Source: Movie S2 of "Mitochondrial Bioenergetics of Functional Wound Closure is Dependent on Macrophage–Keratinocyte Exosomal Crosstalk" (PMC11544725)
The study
The authors label exosomes by cell type in mouse skin wounds and in culture, and test what exosome traffic between keratinocytes and macrophages does during wound closure.

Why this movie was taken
It is one of a pair of live uptake assays. Mouse keratinocytes were transfected with Krt14-promoter plasmids encoding tetraspanins (CD9, CD63, CD81) with a GFP reporter, linked through an IRES to CD47 with an RFP reporter. Exosomes from their medium were labelled with ExoGlow-Membrane dye, and 10^8 particles were added to mouse macrophages ("d3 murine" in the methods, probably day-3 wound macrophages). The companion movie uses exosomes without CD47. Zeiss LSM 880 confocal, single panel: cells in grey, apparently transmitted light; faint reddish specks are present, but the text does not state the dye colour or say what they are. Printed clock 0 to 29.9 min, 300 frames, about 6 s apart. Scale bar 10 µm.

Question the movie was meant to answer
Do macrophages take up keratinocyte exosomes carrying CD47, and to what extent over half an hour?

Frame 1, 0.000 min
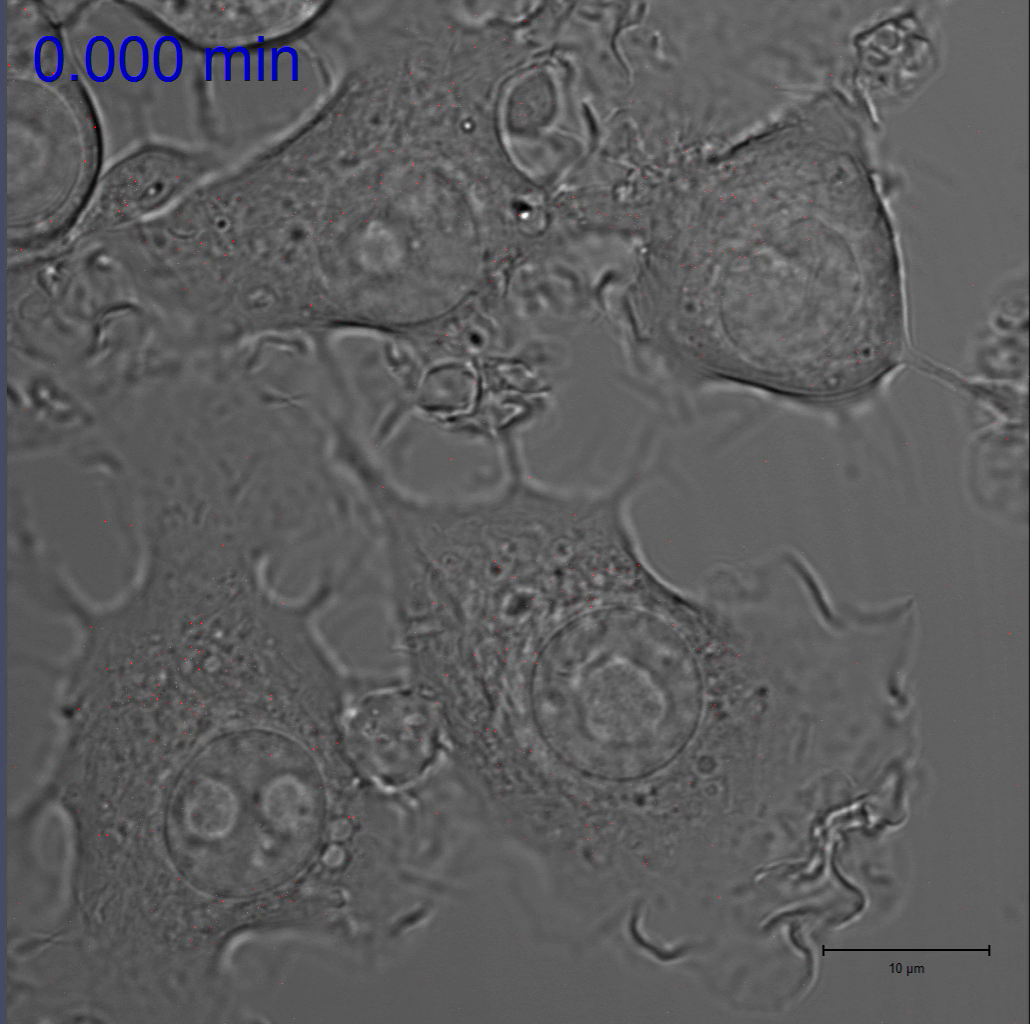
The system is a group of living macrophages about to meet keratinocyte exosomes, and the assay asks whether CD47 on those vesicles restrains uptake. Macrophages sample their surroundings by ruffling, macropinocytosis, endocytosis and phagocytosis, and deliver what they take in to endosomes and lysosomes near the nucleus. In other systems, CD47 engages SIRPα on the macrophage, which recruits SHP phosphatases and damps the myosin-driven engulfment of larger targets. Exosomes, roughly 30–150 nm across, can also enter by endocytic routes that this brake may not fully control, although rat macrophages took in fewer exosomes when these carried extra CD47 (PMC9279928).

The cells look viable and active: they are spread and adherent, with intact nuclei about 10 µm wide, prominent nucleoli suggesting active ribosome production, and granules and vesicles crowded around the nucleus. One cell extends a broad, thin lamella with folded edges that are probably ruffles, a likely site of fluid uptake. Smaller rounded bodies between the cells could be other cells or debris.

Uptake is not yet evident. Pinpoint signals are sparse, but they crowd the granular cytoplasm around the lower cells' nuclei, largely spare those nuclei and are nearly absent from open substrate. That pattern argues against pure detector noise. It fits autofluorescent granules, or exosomes already bound or internalised if they were added before recording, so this frame is a baseline that is not empty.

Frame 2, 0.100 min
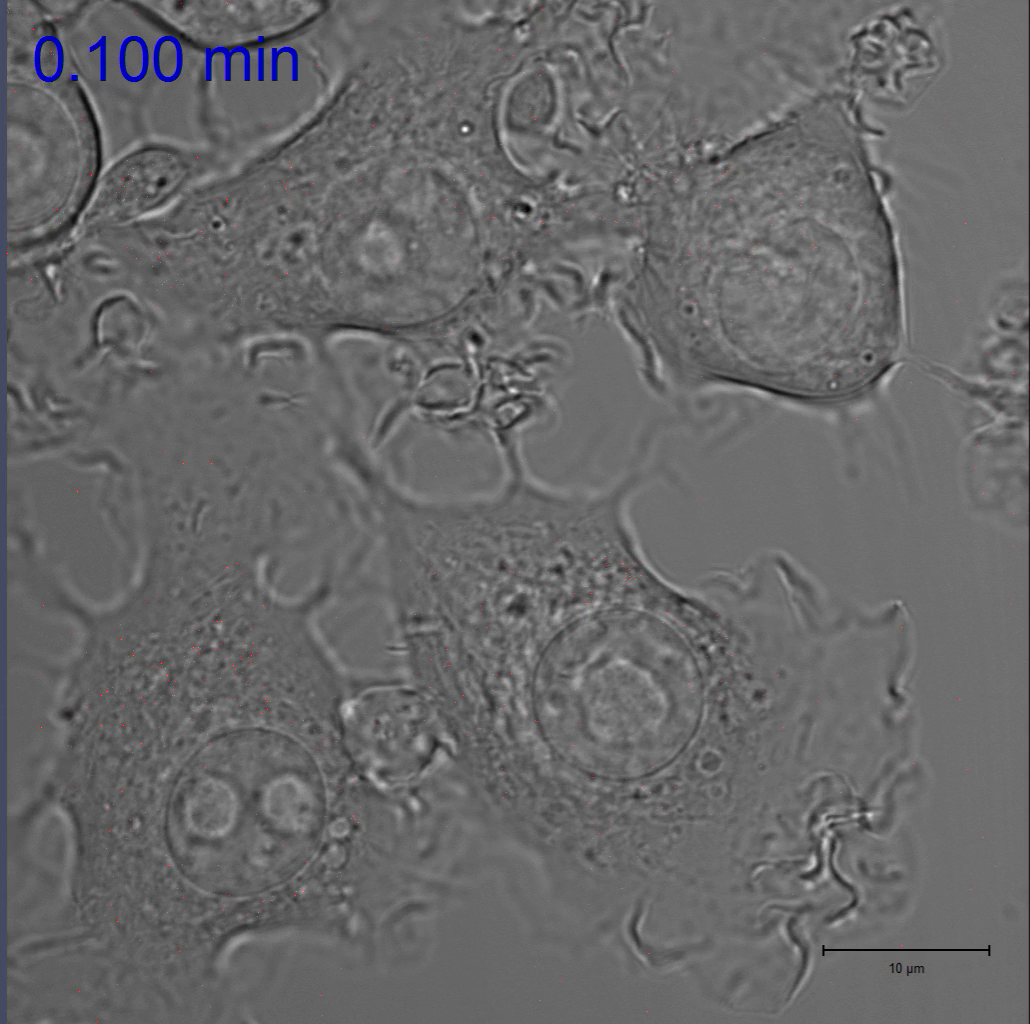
The macrophages are remodelling their edges within seconds while their cell bodies stay put. Over these 6 s, the broad lamella's margin shifts: the straight fold at its upper edge splits into two ridges, and the thick folds further along it bend and rearrange. The nuclei and nucleoli hardly move. This speed supports the earlier reading of these folds as ruffles. Underneath, Rac- and Arp2/3-driven actin branching probably pushes sheets of membrane up, which then fold back.

Between the upper and lower left cells, an arched fold now forms a more complete ring. It could be a ruffle curling into a macropinocytic cup, but it has not been seen to seal or move inward, and a slight focus change could also sharpen it.

Exosome uptake is still not evident. Most individual pinpoint signals do not stay at the same sites for even 6 s, so each is probably only a few photons, but they still crowd the perinuclear cytoplasm and avoid open substrate. A weak cell-associated source, such as autofluorescent granules or faint vesicle cargo, fits better than freely diffusing particles.

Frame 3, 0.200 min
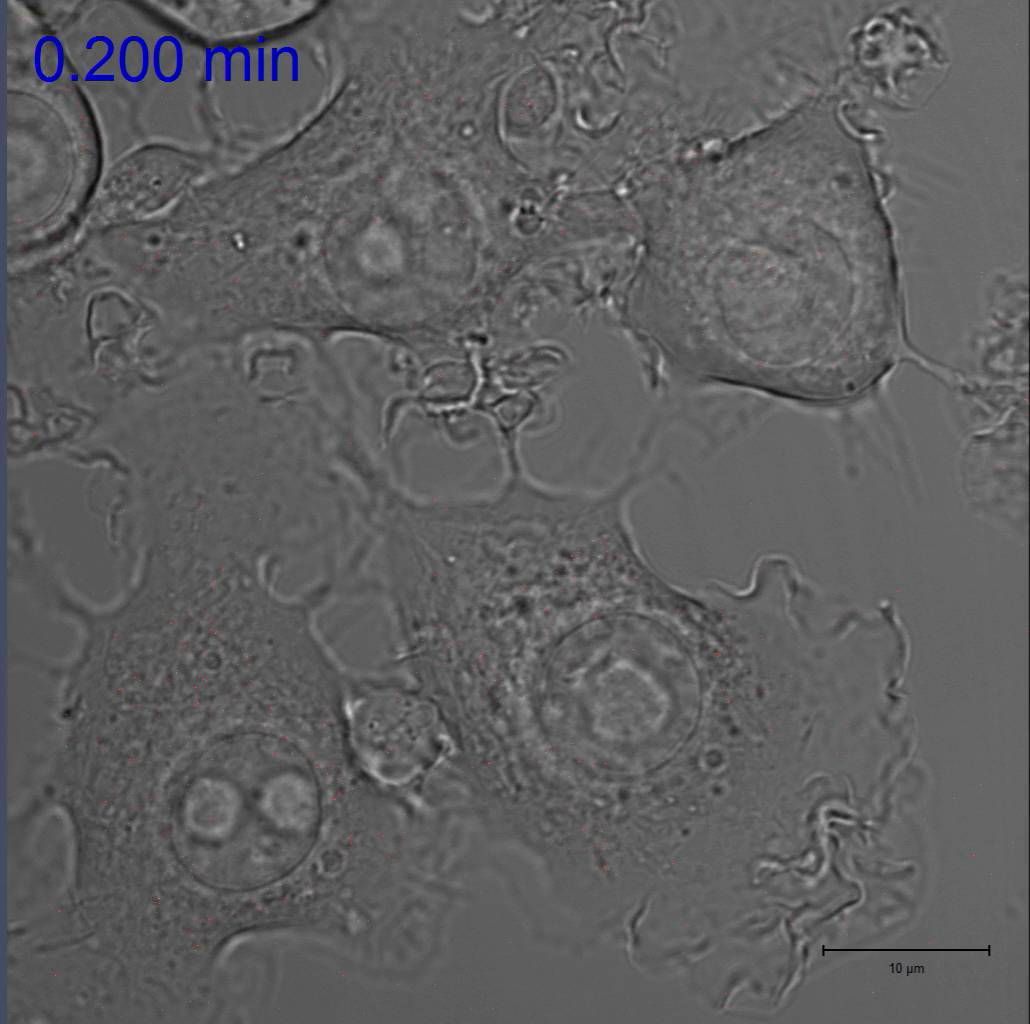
The macrophages keep reshaping their dorsal and marginal membranes, now most clearly where the upper cell meets the angular cell beside it. Within 6 s, a tangle of short folds there gives way to fewer, smoother ridges and a fine, straight strand linking two refractile knots, probably a ruffle edge or retraction fibre under tension. The lamella's upper margin also curls into a continuous ridge. Actin-driven folding and collapse would fit this speed, although nuclear outlines and granules change clarity too, so a small focus shift probably contributes. The arched folds between the upper and lower left cells change outline but do not visibly seal or move inward, so macropinocytosis remains unproven.

Exosome uptake is still not evident. The specks remain about tenfold denser over perinuclear cytoplasm than over open substrate. They spare both lower cells' nuclei, as cytoplasmic granules would, but lie over the upper and angular cells' nuclei, perhaps because cytoplasm covers those nuclei in this focal plane. They mostly do not persist and look smaller than a diffraction-limited spot, so sparse photons from weak autofluorescence are a likelier source than resolved vesicles.

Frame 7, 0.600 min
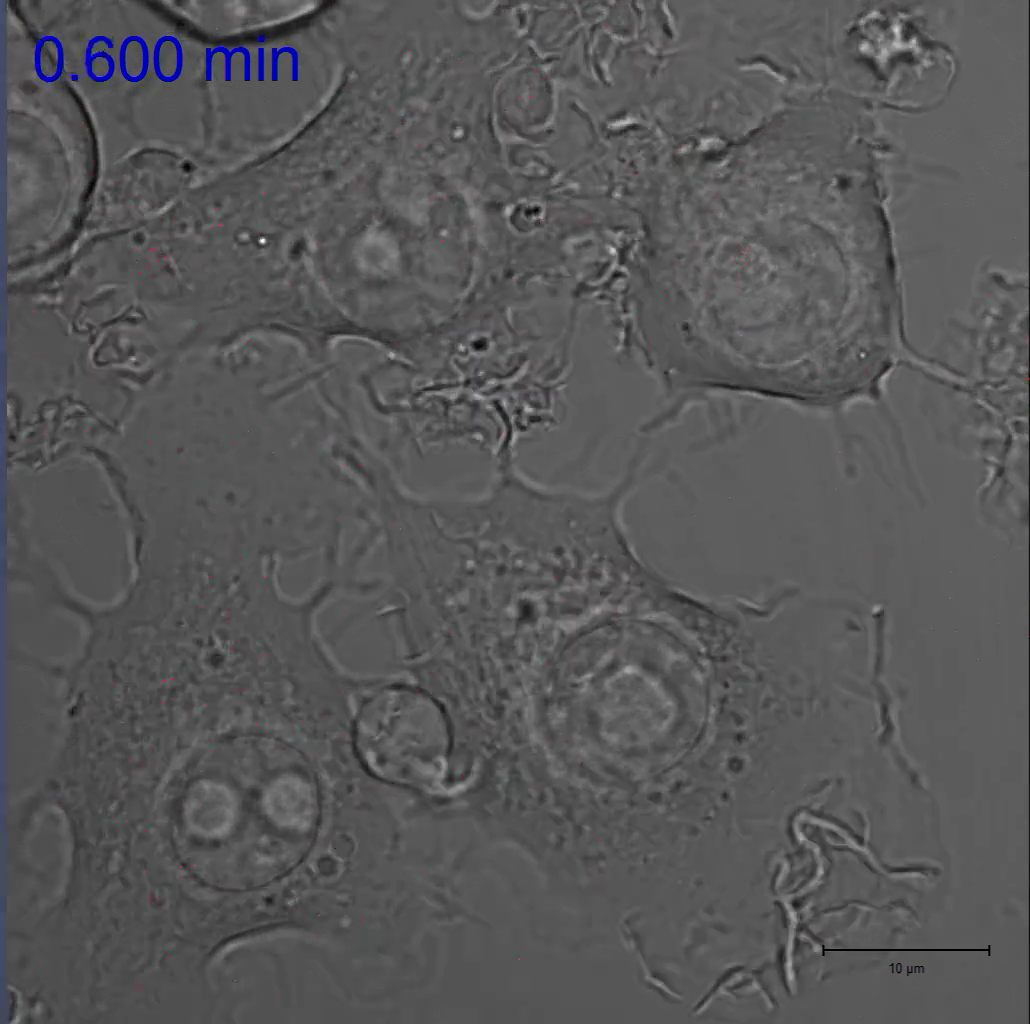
The macrophages are turning over their ruffles in under half a minute. The lamella's upper ridge curls into a hook by about 0.4 min and then flattens, while folds farther along its edge straighten and lengthen. Repeated actin assembly and collapse probably drives this. The arched folds between the upper and lower cells crumple into short, tangled ridges with no visible sealed vesicle, which weakens the macropinocytic-cup reading.

Beside the rounded body wedged between the two lower cells, a curved flap appears by 0.4 min, then thins and lies along its lower side. It could be a neighbour's ruffle probing the body or the body's own protrusion; engulfment is not shown. The body near the angular cell's tip now carries a smooth, clear bulge, possibly a bleb.

Exosome uptake is still not evident, because cell-associated signal falls instead of growing. Specks around the lower right nucleus drop more than tenfold between 0.2 and 0.6 min, those around the lower left nucleus roughly halve, and a loose group still lies over the angular cell's nucleus. Bleaching of weak autofluorescence or the focus shift would explain the fall; accumulating cargo would not.

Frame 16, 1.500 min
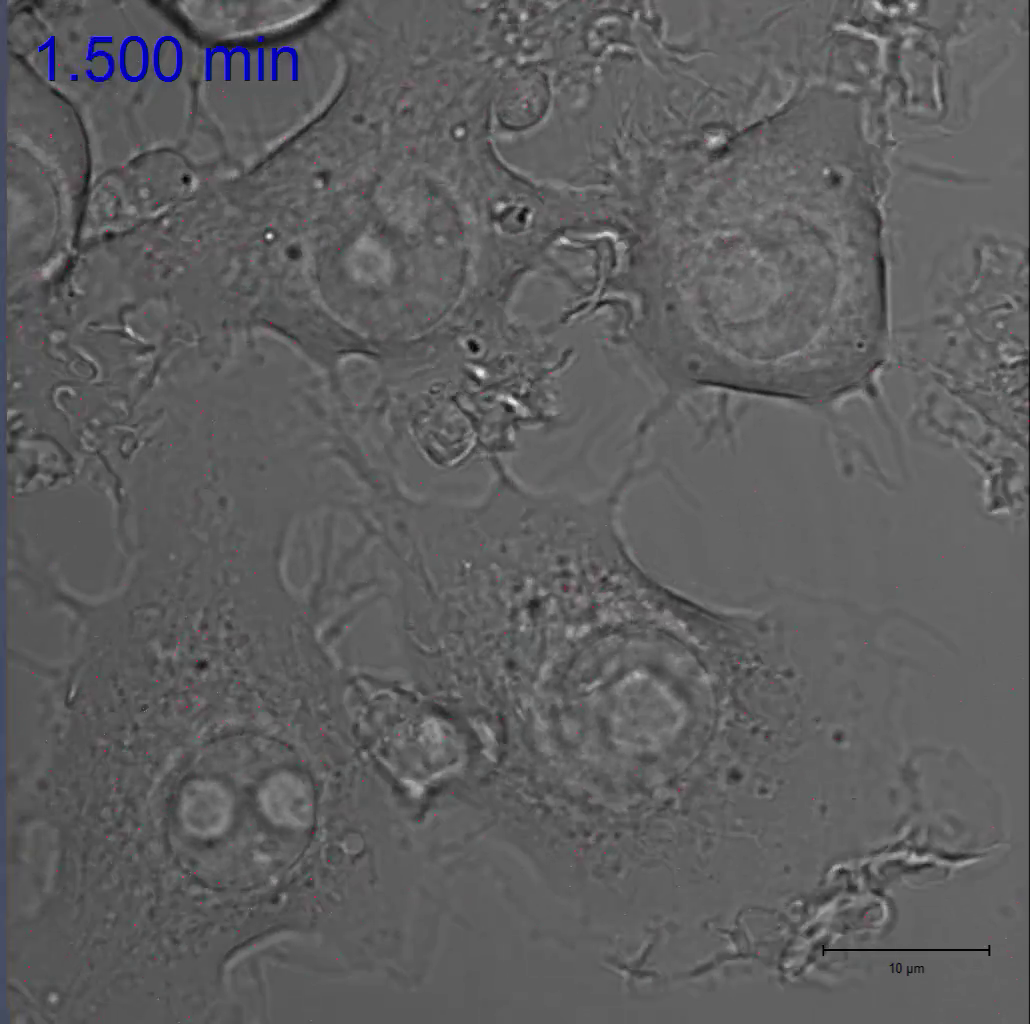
The macrophages are gathering scattered ruffles into larger, more coherent folds, and two nuclei are already creeping. Since the start, the lower right nucleus has moved about 1.5 µm toward its broad lamella and the angular cell's nucleus about 1.2 µm toward the upper cell; the different directions rule out stage drift as the whole cause. On the broad lamella, the long marginal fold fades and the hooked ridges collapse into one compact band between about 1.1 and 1.5 min, probably as actin assembly shifts along the edge. The tangle between the upper and angular cells clears, leaving smooth curved ridges.

Below the upper cell, tangled ridges form a ring about 4 µm across from about 1.2 min. It still holds at 1.5 min, so the macropinocytic-cup reading regains some support, though sealing and inward movement are not shown.

The rounded body between the two lower cells loses its smooth outline after 1 min, becoming angular and ruffled. This favours an active cell or protrusion over inert debris. The clear bulge near the angular cell's tip is now an angular sheet, making a bleb less likely.

Exosome uptake is still not evident: specks stay sparse, and only one small patch in the upper cell's cytoplasm recurs, unchanged since the start.

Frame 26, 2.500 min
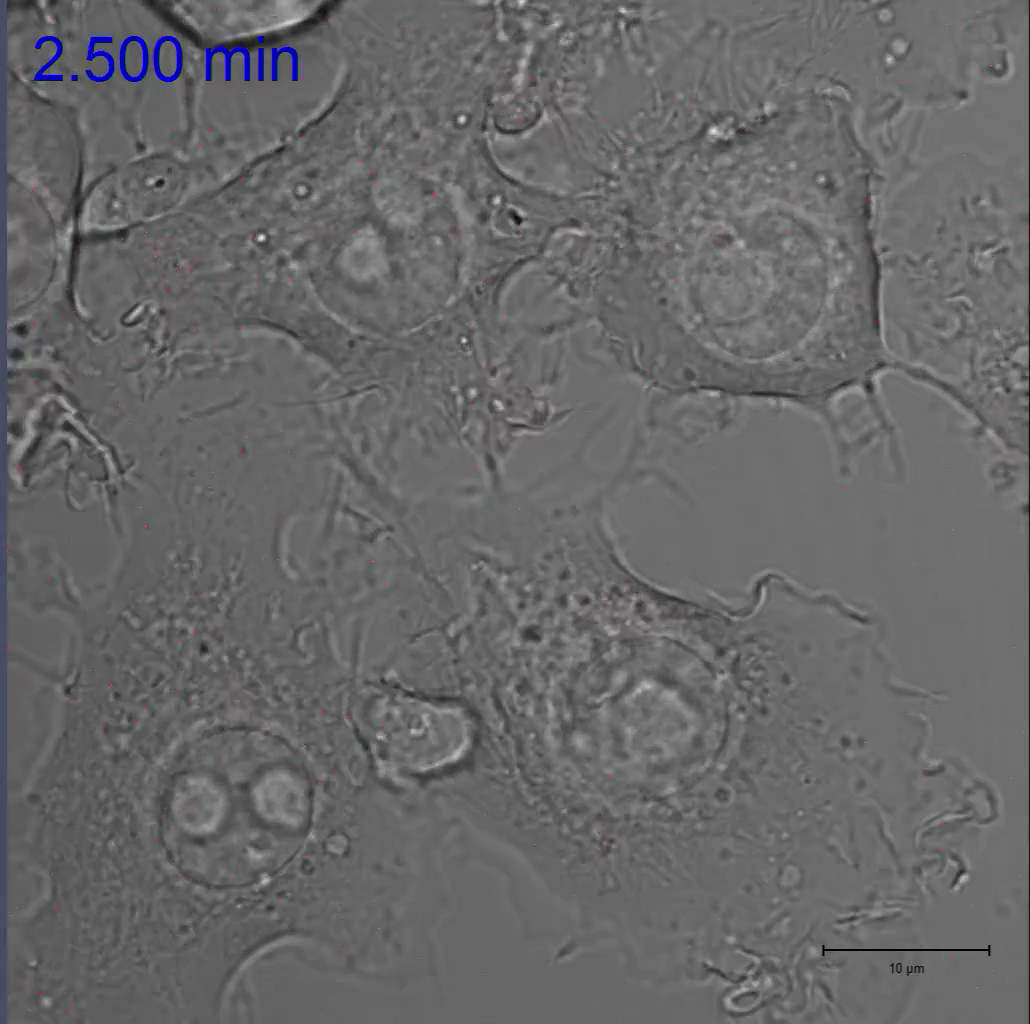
The macrophages are dismantling some ruffles and starting new ones, so exploratory activity shifts around each cell. On the broad lamella, the compact band breaks into smaller curls while a wavy fold appears along the opposite stretch of margin by about 2.2 min, and by 2.5 min folds line most of that edge. Actin assembly probably restarts at new sites as older ruffles collapse.

The ring below the upper cell loosens after 1.5 min and is largely gone by 2.5 min, leaving a few ridges and refractile dots. This weakens the cup reading again; closure into small vesicles remains possible but unseen, and a slight focus change may exaggerate the loss. The body between the lower cells merges with its adjacent flap and smooths, fitting a reversible surface rearrangement.

Specks keep recurring at the same patch of the upper cell's cytoplasm, around a dark granule, and more loosely among the lower cells' perinuclear granules. The upper patch has been present since the first frames and is no stronger overall, so it fits a granule with its own autofluorescence, or cargo taken up before recording, better than uptake now under way.

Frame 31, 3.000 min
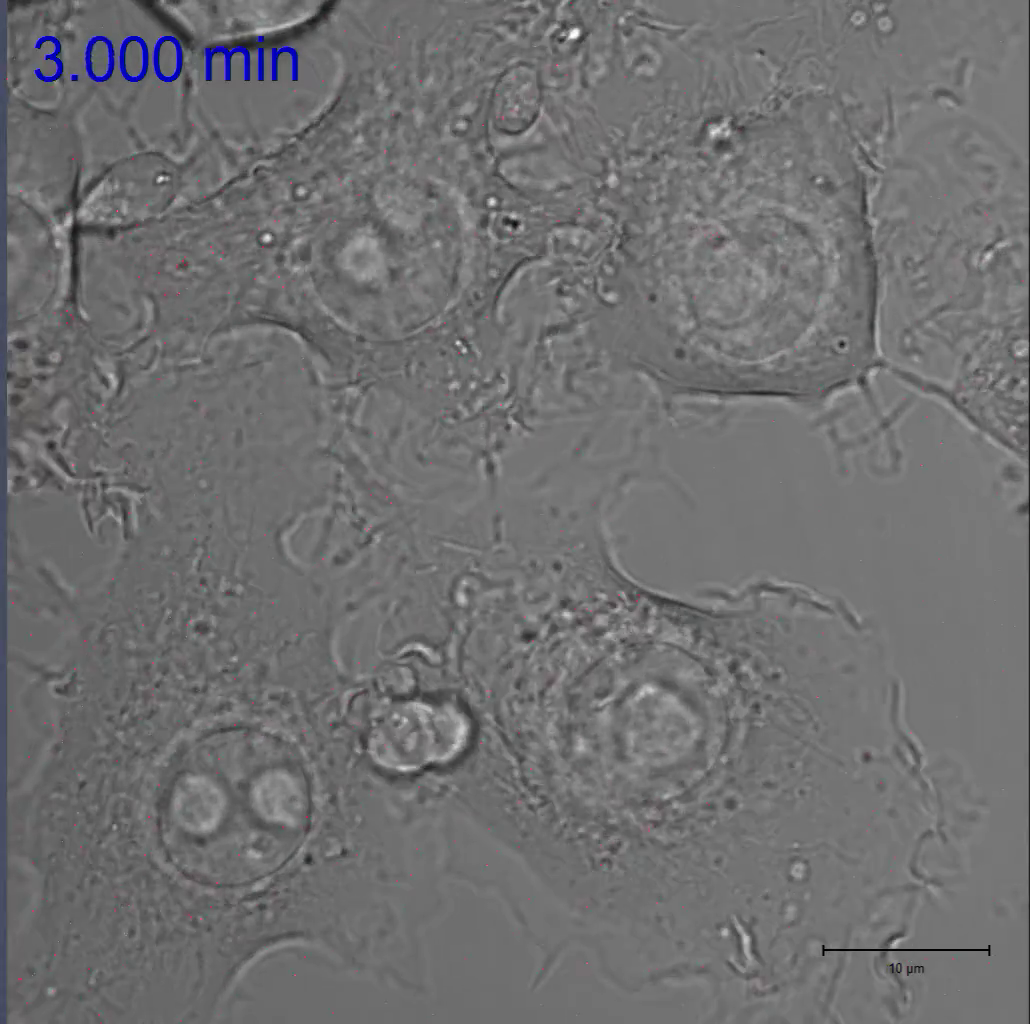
The macrophages keep folding and resorbing their surface, and at one site vesicles now appear where ruffles stood. In the cell at the edge of the field below the upper cell, tall folds break within about 12 s into short, finger-like ridges that gather toward its free margin, exposing several dark, round bodies by 2.8 min. These may be new macropinosomes, but no cup is seen sealing, and existing vesicles could simply have been uncovered. Nearby, a small curl opens into a loop by 2.8 min, then flattens without leaving a vesicle.

The body between the lower cells draws into a compact, two-lobed, more refractile shape while a small curl rises beside it, probably through cortical actomyosin contraction; division is not shown.

In the upper cell's cytoplasm, specks flicker around the same dark granule as before. They look tight at 3.0 min, but averaged over several frames the patch is unchanged since the start. A stable position with no growth fits an autofluorescent granule, or cargo already inside at the start. Specks also recur above the lower right nucleus among perinuclear granules, without steady growth, so uptake remains unproven.

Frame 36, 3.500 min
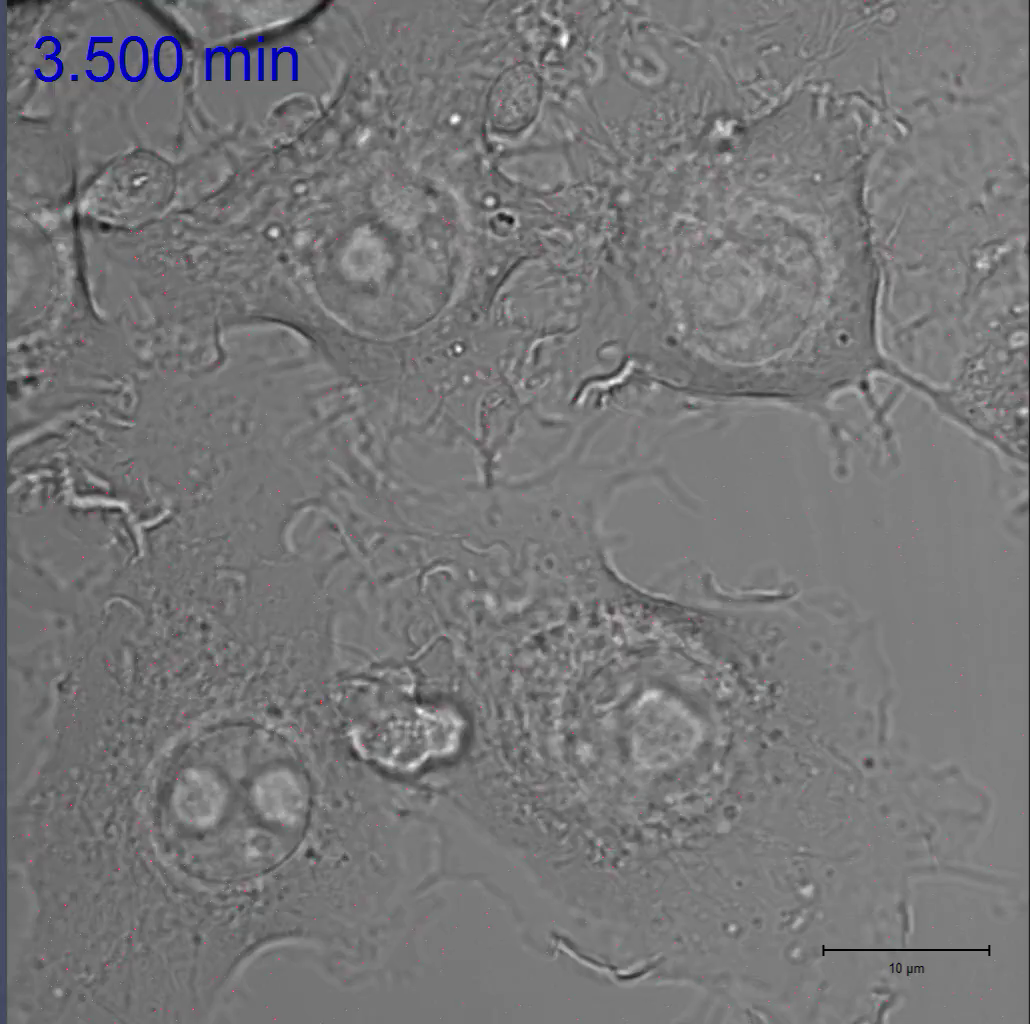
The macrophages are shifting ruffling to new sites, including edges that had been smooth. In the cell at the field's edge below the upper cell, a curved fold rises by 3.2 min and lengthens, while the finger-like ridges merge into long folds by 3.5 min, probably through renewed Arp2/3-driven actin assembly. The angular cell throws up a brief fold at one corner at about 3.3 min, then a stronger ruffle at the opposite end of its taut lower edge. On the broad lamella, older folds shorten or flatten as a new one builds along the lower margin. The clear gap between the upper and lower left cells now holds fine ridges, so thin lamella has probably spread across it, although refocusing may also have revealed membrane already there.

The two-lobed body between the lower cells becomes irregular and ruffled, making division less likely. In the oval body beside the upper cell, two refractile granules change spacing from frame to frame, suggesting loose motion in a fluid-filled compartment.

The upper cell's speck patch flickers but stays at its granule, at the level it has kept since the start. Specks above the lower right nucleus strengthen until about 3.4 min and weaken at once, so neither site shows lasting uptake.

